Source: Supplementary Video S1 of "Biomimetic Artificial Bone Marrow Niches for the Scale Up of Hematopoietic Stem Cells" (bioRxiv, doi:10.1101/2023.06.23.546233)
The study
The authors grow human bone marrow mesenchymal stem cells (MSCs) on protein-coated oil microdroplets to build an artificial bone marrow niche, then add human bone marrow CD34+ hematopoietic stem and progenitor cells (HSPCs) and test how the niche affects them. Flat (2D) co-cultures serve as a comparison.

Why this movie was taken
It is the 2D co-culture; a companion movie (Video S2) shows the droplet version. Unstained MSCs had been grown on a flat surface for 7 days, and HSPCs labelled with a cell tracker dye (shown green) were freshly seeded on top. Single panel: grey is the transmitted-light image, green is the tracker dye in the HSPCs. The methods name the dye as CM-DiI, so green is probably a display colour. Live imaging was at 37 °C and 5% CO2 with a 20x objective. One image every 5 min for 9 h; printed clock 00:00 to 09:00 (hours:minutes). Scale bar 100 µm.

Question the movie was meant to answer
How do freshly seeded HSPCs behave on a flat layer of MSCs over the first hours, and what contact, if any, do the two cell types have?

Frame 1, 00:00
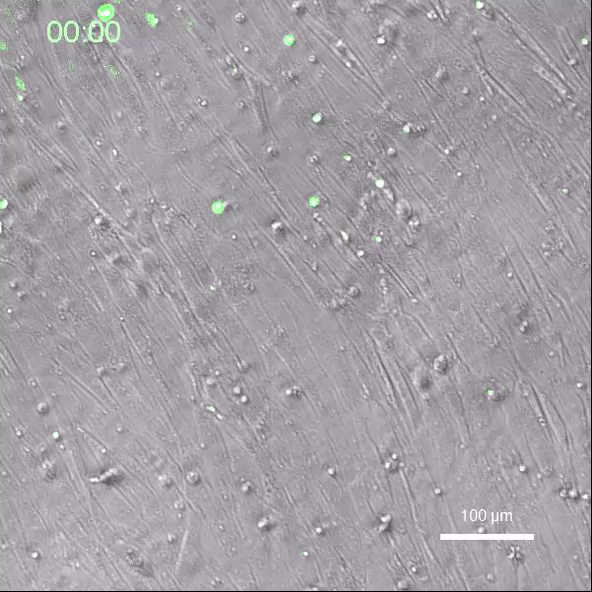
The system is a stripped-down bone marrow niche, with human MSCs as the stroma and freshly added CD34+ HSPCs as its potential occupants. In marrow and other co-cultures, stromal cells secrete CXCL12 and present stem cell factor, VCAM-1 and fibronectin. HSPCs sense and grip these through CXCR4, c-Kit and integrins such as VLA-4, and can then polarise, crawl over the stroma or squeeze beneath it. The movie tests which of these behaviours appear within nine hours on a flat layer; none of these molecules is labelled here.

After seven days, the MSCs have formed a nearly continuous sheet of long, thin cells lying largely parallel, as crowded fibroblast-like cells do. The HSPCs are sparse, and the clearest tracker-labelled ones are compact and round, roughly 10–15 µm across, with no obvious leading edge or trailing tail. This fits cells that have recently settled and not yet polarised, though one frame cannot show whether they are attached or merely resting on the MSCs.

Smaller labelled specks and irregular patches are probably cell fragments, dye aggregates or dye taken up by MSCs. The many unlabelled round bodies could be debris, rounded or dying MSCs, or poorly stained HSPCs, so only the well-labelled round cells can be identified as HSPCs with reasonable confidence.

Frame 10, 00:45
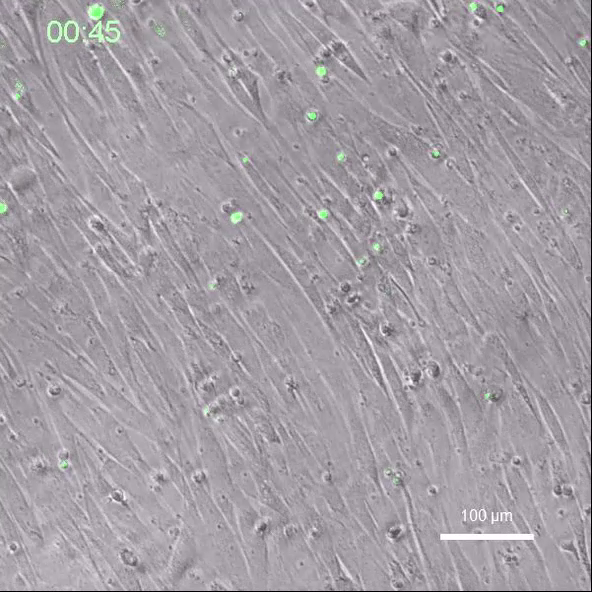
The HSPCs are still in an early, loosely held stage: a few shift across the MSC layer, then slow, and none becomes clearly polarised. The labelled HSPC nearest the upper middle travels about 35 µm in the first 10 minutes, but only another 15 µm or so by 00:45. Two well-labelled HSPCs below it make smaller early shifts in a similar direction, roughly along the MSC axis, then mostly jitter. Another between them barely moves, so the whole field has not simply drifted.

The slowing could mean that HSPCs are forming their first integrin bonds with the stroma, but it also fits passive settling or rolling that dies away as fluid currents calm after seeding. Their shapes stay round, so active crawling is not shown.

The MSCs keep their alignment. Their sharper outlines, and several apparently new labelled spots, come and go with focal plane, so they are not evidence of MSC spreading or HSPC arrival.

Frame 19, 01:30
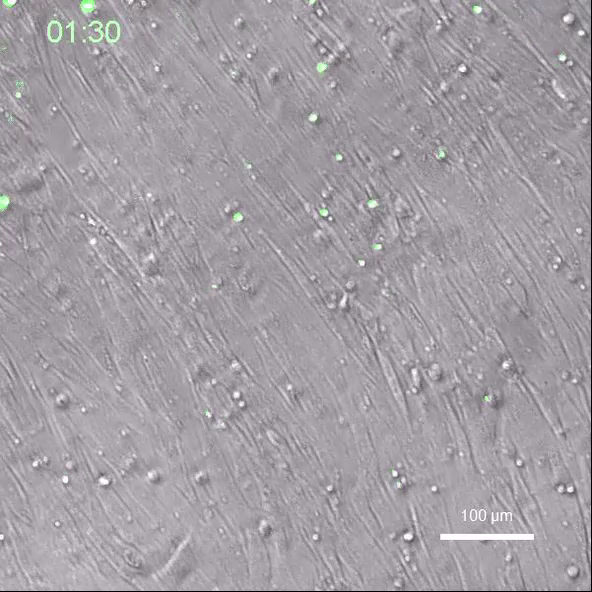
The labelled HSPCs have mostly stopped travelling and are being held in place, loosely or firmly, on the MSC layer. Most stay within a few micrometres of where they were at 00:45. One in the central group shifts about 10 µm, but none forms a lasting front and tail. Their staying put as nearby cells move fits early adhesion better than calm fluid alone, though no integrin bond is visible.

Some unlabelled round cells are active. One below the central group appears to advance roughly 70 µm by 01:20, pausing between about 01:00 and 01:10, while a neighbour elongates and changes shape. Stop-and-go movement past stationary neighbours suggests amoeboid crawling rather than flow, so at least some of these bodies are probably living cells, not debris. They could be poorly stained HSPCs or other marrow leukocytes.

The MSC sheet keeps its alignment; its fading at 01:30 is a focus shift, so HSPC passage beneath it cannot be judged.

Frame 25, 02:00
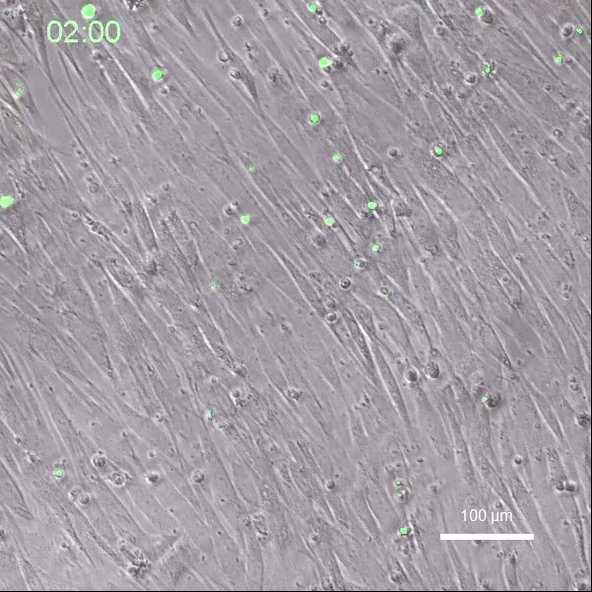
Most labelled HSPCs remain held on the MSC sheet, but a late mover shows that the population has not all settled. This labelled HSPC enters beneath the clock at about 01:40 and covers roughly 95 µm in 20 minutes, peaking near 7 µm/min before slowing at 02:00. A bright HSPC near its entry point barely shifts. An unlabelled round cell in the lower right travels about 90 µm, mostly before 01:45, then nearly stops.

The labelled HSPC follows the MSC axis, which could mean amoeboid crawling guided by the aligned stroma. The unlabelled cell instead cuts obliquely across the MSCs, about 50° off their axis, so guidance does not explain both. Their speeds are plausible for crawling, but they look round and head roughly the same way, so a weak current rolling loosely held cells past attached ones also fits. Two central HSPCs creep only about 10 µm in a similar direction.

Below the central group, the elongated unlabelled cell has rounded up, so its polarity was brief. Some round bodies show tracker only in the sharper focal plane, so lack of visible dye does not exclude an HSPC.

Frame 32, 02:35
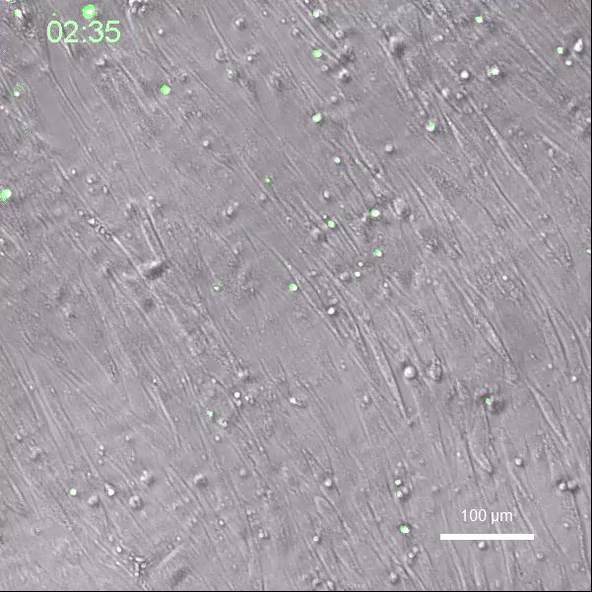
Some labelled HSPCs are probably crawling by now, in bouts and with pauses, while most others stay held on the MSCs. The clearest, on the left edge of the central group, travels about 90 µm: roughly 45 µm by 02:10, then almost nothing until 02:25, then fast again at 3–4 µm/min. Its path follows a long MSC edge, as if the aligned stroma guides it.

An HSPC upper right of the group moves about 25 µm roughly the opposite way, mostly after 02:10, while a neighbour at the top of the group barely shifts. Opposed directions and a mid-track pause weaken the single-current explanation given at 02:00. Intermittent amoeboid motility, with adhesions gripping and releasing, fits better, though the cells look round and neither protrusions nor bonds can be resolved.

The late mover beneath the clock adds only about 18 µm, so it too is settling. The MSC sheet looks unchanged until 02:35, when a focus change brightens round cells and hides MSC detail.

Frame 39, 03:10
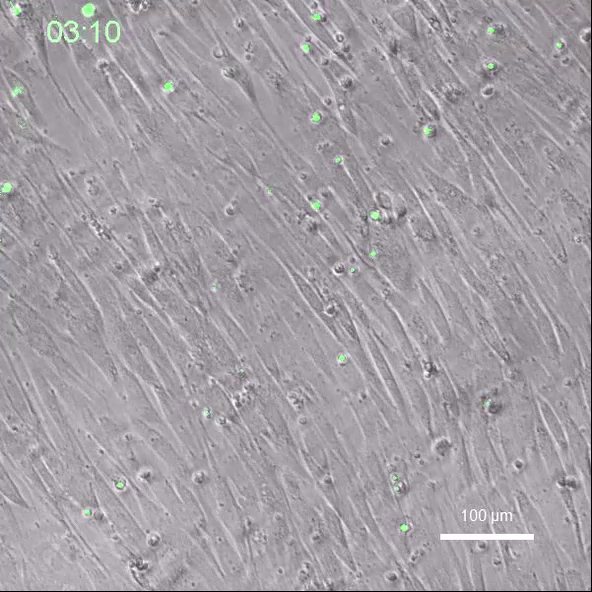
HSPC movement on the stroma now looks like sustained guided crawling in a minority of cells. The labelled HSPC that left the central group's left edge covers about 90 µm more along the MSC axis. It slows around 02:50, reaches about 4 µm/min by 03:00, then slows again to 1–2 µm/min. Meanwhile a central HSPC creeps about 25 µm the opposite way, fastest between 02:50 and 03:00, while labelled neighbours on either side stay put. Simultaneous opposite travel along one axis argues strongly against a shared current and fits contact guidance, with cells following aligned MSC edges or matrix in either direction.

The stroma is not quite still: MSCs next to the creeping HSPC appear to slide about 2–7 µm along their own length, the same way it moves. Riding on a gliding MSC could therefore supply part of its creep, but not the long run.

An unlabelled, briefly elongated cell also appears to travel about 70 µm along an MSC edge above this group. By 03:00 an unlabelled oval body sits against a held HSPC; whether it crawled in is unclear.

Most labelled HSPCs remain held, so adhesion probably varies between cells. The MSC sheet keeps its alignment, and lasting HSPC–MSC contact cannot be distinguished from overlap.

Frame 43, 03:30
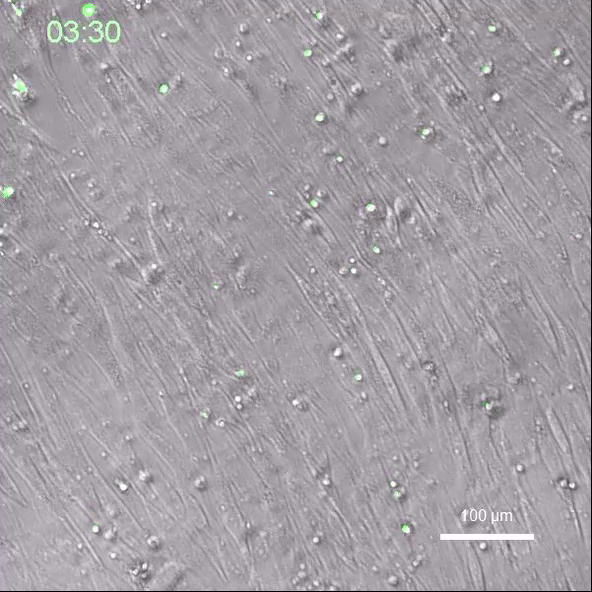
HSPC crawling continues in bouts on a mostly stationary population, with cells switching between gripping and moving on a timescale of minutes. The labelled HSPC that left the central group barely moves until 03:20, then resumes along the MSC axis, reaching about 3 µm/min by 03:30 and covering roughly 25 µm. Another, at the lower left, creeps 15–20 µm the same way without a clear pause. Meanwhile a central HSPC drifts about 10 µm the opposite way as close labelled neighbours hold, again favouring guided crawling over a shared current. Probably integrin grip and cortical contractility alternate, but neither is visible.

The oval unlabelled body that sat against this HSPC becomes irregular and elongated from 03:15, and the two end up separated. This suggests a deformable living cell and a brief contact, though whether it is a leukocyte or a rounded MSC is unclear. An unlabelled round cell in the lower right also appears to travel at least 60 µm.

Below the clock near the left edge, a bright labelled body appears by 03:30 where only diffuse, speckled tracker lay five minutes before. With no focus change at that step, it probably settled from the medium, so labelled material is still arriving.

The focus shift from 03:25 hides MSC detail, so the sheet's response cannot be judged.

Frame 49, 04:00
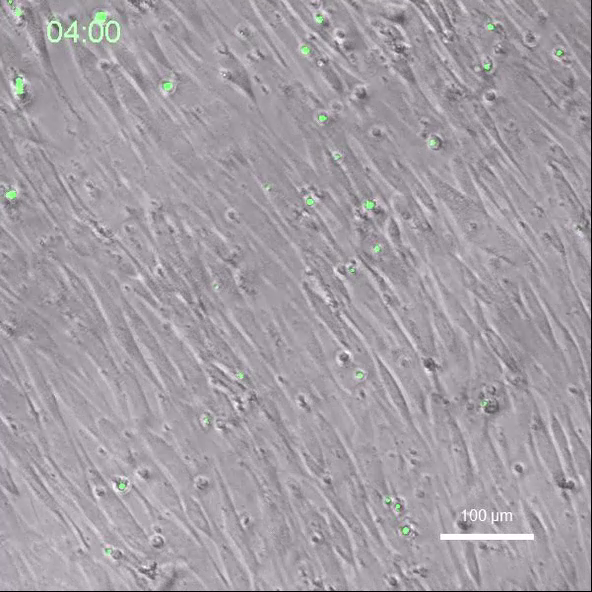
The HSPCs have entered a quieter phase, with most held on the stroma and a few creeping. The cell that crawled far from the central group has nearly stopped, about two hours after setting off, so its motility was a long bout, not a permanent state. The lower-left HSPC continues steadily at about 1 µm/min, covering roughly 28 µm along the MSC axis and ending against an unlabelled round cell. Two others, the one upper right of the central group and one of a close pair near the bottom, creep about 15 µm, mostly between 03:40 and 03:50. The bright HSPC beside the clock moves about 12 µm only after 03:50. Most creep the same way, so a weak drift may contribute, but the different start times and the fixed neighbours favour local release of adhesion.

With the MSCs back in focus, the sheet shows no gaps or realignment near held HSPCs. The labelled cells remain round and refractile, which suggests they sit on top of the MSCs; none clearly flattens or tucks beneath.

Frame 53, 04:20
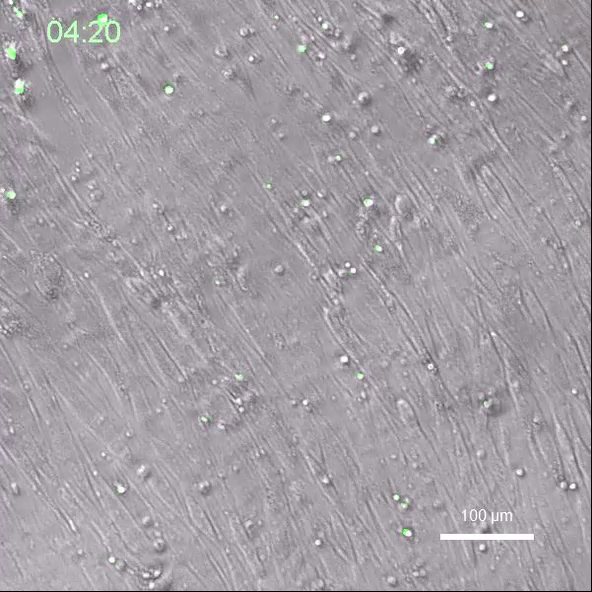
The quiet phase continues: most labelled HSPCs shift less than about 5 µm, probably because grip on the MSC layer outweighs propulsion, though weak motility cannot be excluded. The lower-left HSPC slows to about 0.5 µm/min, still close to the unlabelled cell it reached. The close pair near the bottom creeps about 10 µm, mostly by 04:10, with its two members staying together.

A bright labelled cell in a granular coat appears near the left edge by 04:05, below the clock's level, shifts about 5 µm and then stays put, about 40 µm from an already held labelled body with a similar coat. Such a ragged coat suggests a small clump of cells and debris rather than a lone crawling HSPC. The scene shows quick arrest after arrival, not attraction.

An unlabelled round cell left of the central group appears to accelerate along the MSC axis, covering about 75 µm and half of that after 04:15, though its identity between frames is uncertain.

One MSC to the upper right of the central group develops a dense band, about 30 µm wide, from 04:10. It persists through the focus shift, suggesting local membrane ruffling or retraction. No labelled HSPC touches it, so this is probably ordinary stromal motility.

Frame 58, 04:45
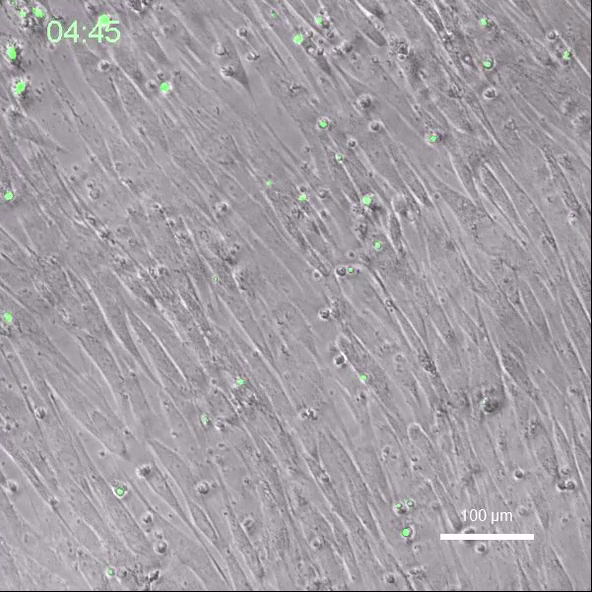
Most HSPCs remain held on the stroma, while one unlabelled cell shows how abruptly a run can end. The round cell that was speeding up left of the central group appears to continue along the MSC axis at about 5 µm/min, covering roughly 60 µm by 04:35. It then almost stops beside another unlabelled body at an MSC edge. Amoeboid crawling followed by renewed grip fits this, though jamming against an obstacle or rolling cannot be excluded. It shows no tracker even in the sharper plane, which reveals dye in several neighbours, so its identity stays open.

Labelled HSPCs mostly shift under 7 µm. One near the top and one near the bottom left creep about 10 µm in roughly opposite directions, arguing for local motility over a shared drift.

Labelled material is also still arriving. In the upper left corner a granular clump with a labelled patch lands by 04:25 and stays there, and a labelled body appears at the left edge by 04:40, without a focus change, and holds immediately. Aggregates of cells and debris settling out of the medium fit this better than crawling in.

The dense MSC band persists without clearly advancing, making a brief ruffle less likely; no labelled HSPC touches it.

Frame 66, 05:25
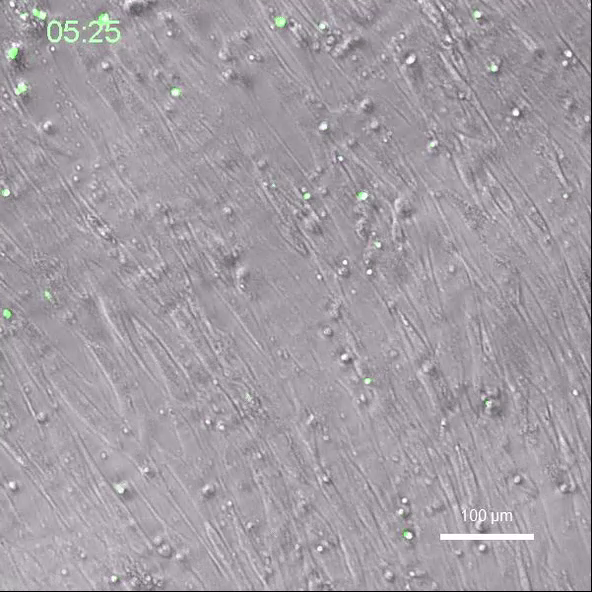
HSPC motility picks up slightly but stays slow and individual, as expected if each cell releases its own grip rather than being carried by fluid. A labelled HSPC near the upper middle creeps about 25 µm along the MSC axis, leaving its labelled neighbour almost in place. Another, to the right of the clock, holds until about 05:10, then moves about 13 µm the opposite way, which again argues against a shared drift.

At the bottom of the central group, a small labelled cell sits beside an unlabelled round one until 05:05, jumps about 15 µm away by 05:10, then holds. Cell–cell contact here therefore looks brief and weak, probably proximity rather than lasting adhesion.

An unlabelled round cell above the dense MSC band covers roughly 25 µm between 05:00 and 05:05, cutting across the MSC axis, so contact guidance is not absolute. A labelled body appears near the left edge by 05:00 and stays put.

The dense band and the MSC alignment show no clear change.

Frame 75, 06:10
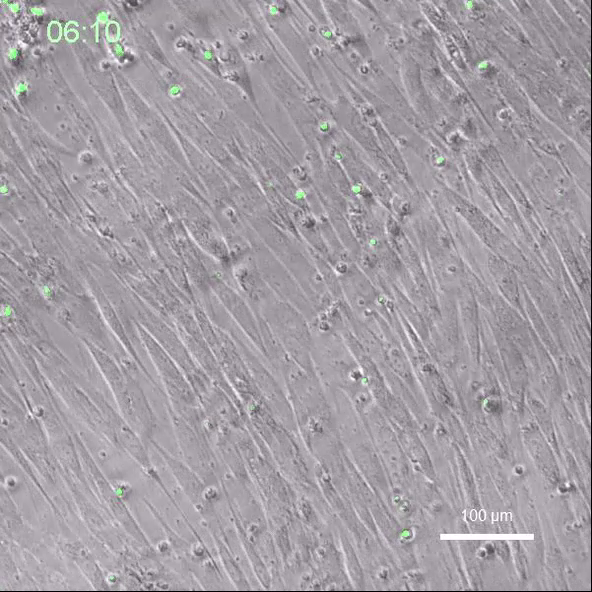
HSPC release from the stroma becomes easier to see, with one held cell changing state while its neighbours stay put. The small labelled cell at the bottom of the central group stays nearly still until 05:50. It then covers about 30 µm along the MSC axis, at roughly 2.5 µm/min after 06:00, and ends beside an unlabelled body already there. Another, to the upper right, creeps about 19 µm the same way, while two near the top shift about 15 µm the opposite way, so local motility still fits better than a current.

An unlabelled cell above the upper-right HSPC travels about 95 µm along the MSC axis, accelerating to about 5 µm/min after 06:00, and looks irregular by 06:10. This suggests amoeboid crawling, though its identity stays open.

The largest arrival so far builds in the upper left corner: between 05:30 and 05:40 a granular mass about 30 by 55 µm joins the clump already there and then stays. By 06:10 a labelled granular clump also lies just below the clock, and a labelled cell with granular material has appeared farther right by 05:50. These look like settled aggregates of cells and debris, so not every late labelled cell is an HSPC that crawled in.

The dense MSC band is largely unchanged after two hours, favouring a stable thickened or granular region over ruffling.

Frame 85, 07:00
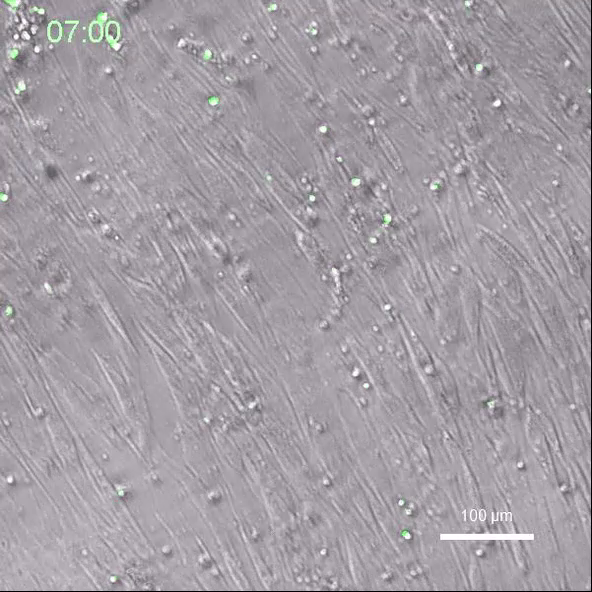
HSPC release from the stroma now looks abrupt, with individual cells holding for long periods and then shifting within minutes. The labelled HSPC right of the clock stays put until 06:50, then lands about 40 µm away by 07:00. The HSPC right of the central group is met by an irregular unlabelled body by 06:20. It then moves about 27 µm between 06:25 and 06:35, before holding again. The encounter was brief, and whether it triggered the release is unknown. Both steps run oblique to the MSC axis and in different directions while neighbours hold, which weakens both strict contact guidance and a shared current, though rolling after detachment remains possible.

Within the central group, an irregular unlabelled body becomes granular by 06:25. Faint tracker specks appear there by 06:35 and strengthen to one bright spot by 06:50 without a focus change. An arriving or uncovered HSPC, or a dying cell shedding fragments, could explain this; dye transfer is not shown. A second granular clump, without visible tracker, appears below the group by 06:50 and trails particles by 07:00.

One MSC near the left edge retracts: between 06:35 and 06:40 its thin, fan-like process pulls back over 20 µm into a dark granular stump, on which speckled tracker shows by 06:50. Elsewhere the MSCs stay aligned.

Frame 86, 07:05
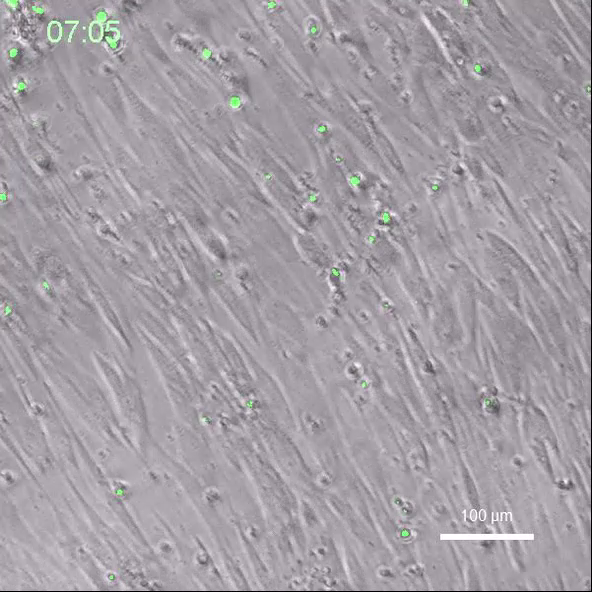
The HSPC right of the clock that released around 06:50 is still moving, so this was a run rather than a single jump. It covers about 24 µm in five minutes, close to 5 µm/min, oblique to the MSC axis, while the labelled HSPC just above it stays within a couple of micrometres. That speed fits amoeboid crawling after its grip on the stroma loosened. The cell remains round with no visible front or tail, though, so a weakly tethered cell rolling over the sheet is still possible.

Nearly all other labelled HSPCs hold, which suggests that release is controlled cell by cell. The tracker spot that formed in the granular body of the central group stays in place. The second granular clump, which settled below the group at 06:50, now shows tracker at its upper end for the first time. Focus changed at this step, so the dye may have been hidden before; an HSPC carried in the clump and part of a dying cell are both possible.

The MSC sheet, partly back in focus, is still aligned and largely continuous, apart from the retracted cell near the left edge. Several labelled spots reappear only with that focus change, so they are not arrivals.

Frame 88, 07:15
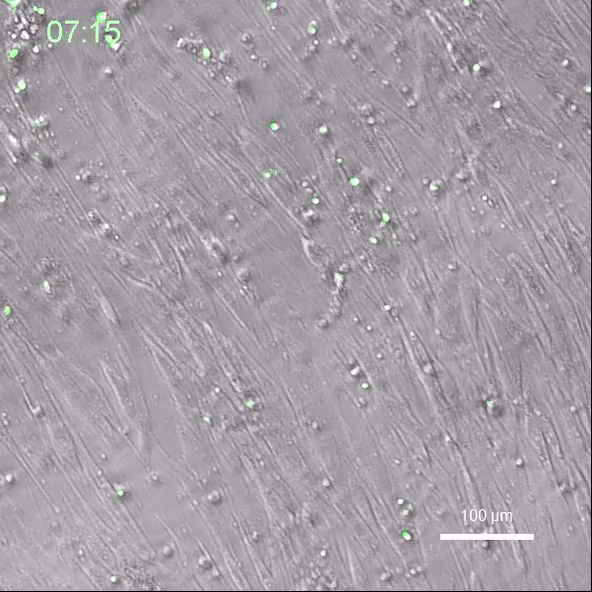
The mobile HSPC right of the clock speeds up, so its run now looks sustained, with total travel of roughly 115 µm since about 06:50. It covers about 15 µm by 07:10 and 33 µm more by 07:15, reaching 6–7 µm/min. Its path bends slightly toward the MSC axis and ends about 50 µm from the nearest labelled cells of the central group. Those neighbours mostly shift under 5 µm, so a shared current is unlikely. Amoeboid crawling with weak grip fits the speed, but the cell still looks round, so rolling cannot be excluded. Attraction to the group is not shown, since it has reached no one.

At the group's left edge, tracker signal in a nearly stationary cell becomes irregular and spreads by about 10 µm at 07:15. A protrusion, fragmentation or a newly exposed neighbour could explain this.

The granular clump below the group loses its visible tracker as focus shifts at 07:10, so this does not show that the labelled material left. No new MSC gap or realignment is apparent.

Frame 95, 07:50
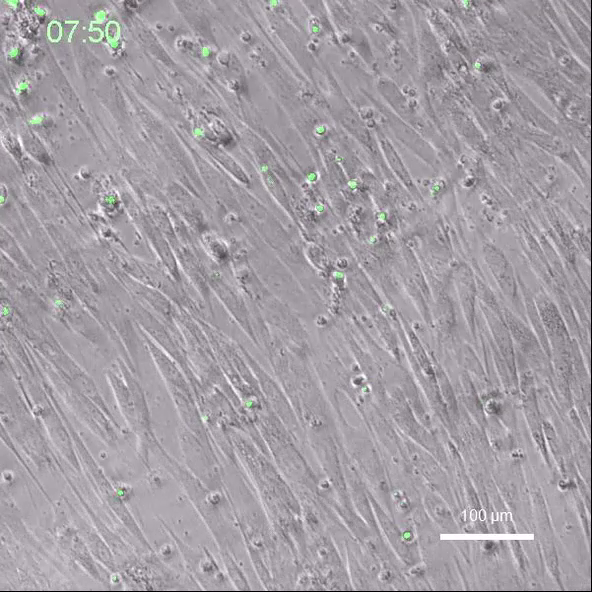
The mobile HSPC right of the clock ends its run and is held again, this time inside the central group. It covers about 31 µm by 07:20, then slows to about 3 µm/min until 07:30 and moves little after 07:40. It stops beside, but not clearly touching, a cluster of granular and labelled cells. Gradual braking while neighbours hold fits renewed grip on stroma or matrix, though a rolling cell catching is possible; attraction remains unproven.

An HSPC near the left edge creeps about 22 µm along the MSC axis, while the older lower-left HSPC stays held.

At the group's left edge, speckled tracker lies on one side until 07:30, tightens by 07:40, then appears farther along the MSC axis. That shift weakens the exposed-neighbour idea and favours a deforming cell or moving labelled fragments.

A granular body trailing particles appears over an MSC between the clock and the central group by 07:40, with a round labelled cell at its edge by 07:45. Another tracker-bearing clump appears farther left at 07:50. These are probably settling or drifting clumps containing dying cells, so late arrivals need not be crawling HSPCs.

